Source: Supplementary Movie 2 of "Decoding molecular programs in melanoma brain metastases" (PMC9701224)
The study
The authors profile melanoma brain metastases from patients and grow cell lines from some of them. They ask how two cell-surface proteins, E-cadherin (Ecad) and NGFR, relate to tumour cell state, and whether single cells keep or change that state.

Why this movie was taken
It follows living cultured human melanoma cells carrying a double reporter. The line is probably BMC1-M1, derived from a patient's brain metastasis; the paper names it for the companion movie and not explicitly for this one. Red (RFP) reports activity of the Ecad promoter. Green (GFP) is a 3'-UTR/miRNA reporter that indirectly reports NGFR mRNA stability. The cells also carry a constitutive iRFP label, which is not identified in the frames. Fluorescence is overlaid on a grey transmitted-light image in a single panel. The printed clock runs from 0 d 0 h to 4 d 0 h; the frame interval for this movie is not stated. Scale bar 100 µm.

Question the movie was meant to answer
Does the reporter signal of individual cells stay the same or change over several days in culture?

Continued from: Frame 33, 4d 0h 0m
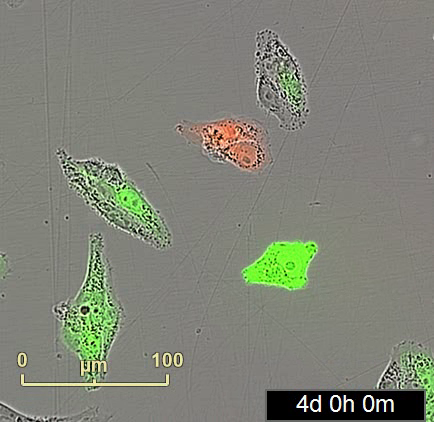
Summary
Melanoma cells can move between a differentiated, E-cadherin-linked program and a neural-crest-like, NGFR-linked one. Here RFP reports Ecad-promoter activity and GFP indirectly reports NGFR mRNA stability, both with a lag because the proteins must build up and decay. Over the first 12 h the sparse cells attach, spread and begin to proliferate. One reporter-dark cell probably divides by 6 h; one product collapses by 15 h, and the other shows a trace of RFP from 18 h, clear by 1 d 3 h, rounds at 1 d 15 h and gives two RFP-positive daughters by 2 d. Their summed RFP then rises about sixfold by 4 d, so the promoter stayed active. The once-blebbed, initially dark cell yields a four-nucleus cluster in which one cell raises its GFP about tenfold between 2 d 3 h and 2 d 15 h, then levels off. The dim aligned pair probably divides between 2 d 9 h and 2 d 15 h; one cell's peak GFP then rises about 2.6-fold from 2 d 12 h to 3 d 12 h. The isolated GFP-high cell flattens from about 1 d 6 h and widens from about 310 to 1200 µm², bright and undivided.

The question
Both happen: strong states persist, while some dark or dim cells change. The GFP-high cell keeps GFP from 0 d to 4 d. The RFP lineage goes from dark (0 d 12 h) to faintly positive (1 d 3 h) to strong (4 d 0 h). Single cells in the once-blebbed and aligned clusters gain GFP after 2 d. The spindle group starts as a GFP-positive and a dark cell and has no dark member distinguishable from 2 d 0 h; that cell gained GFP, was covered or was lost. I saw no swap between GFP and RFP here, but in the companion movie members of a GFP-positive colony lose GFP and become RFP-positive within 4 d. The movie answers partly: few cells are followed, divisions are inferred, overlap and thickness affect signal, the brightest GFP is near the display limit, and long-lived reporter could hide brief changes. NGFR protein is not measured.

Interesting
First, the two probable sisters had opposite fates: one collapsed by 15 h, and the other showed its first RFP within about 3 h. Death signals or shared stress might favour the switch, but chance is equally likely from one case (low confidence). Track many sister pairs with a caspase reporter, and ablate single sisters.

Second, in two lineages one cell gained GFP soon after a probable division while its neighbours stayed dark or dim. Unequal miRNA inheritance or later divergence could explain it; so could a change in the reporter's own promoter, which is a constitutive viral one in a related construct [PMC8835814] (high confidence in the rise, low in its cause). Use a nuclear label for lineage tracking, then measure the miRNAs and NGFR mRNA in sisters, with a control reporter lacking the miRNA sites.

Third, the GFP-high cell spread to four times its footprint around a large interphase nucleus and never divided, while other lineages appeared to. In drug-treated melanoma, NGFR-high cells divide slowly [PMC5248573], so it may be slow-cycling or arrested (certain that it did not divide here, low confidence in a link to GFP, since the GFP-positive spindle group did gain nuclei). Combine a FUCCI cell-cycle reporter with sorted GFP-high and GFP-low cells, and test survival under drug.

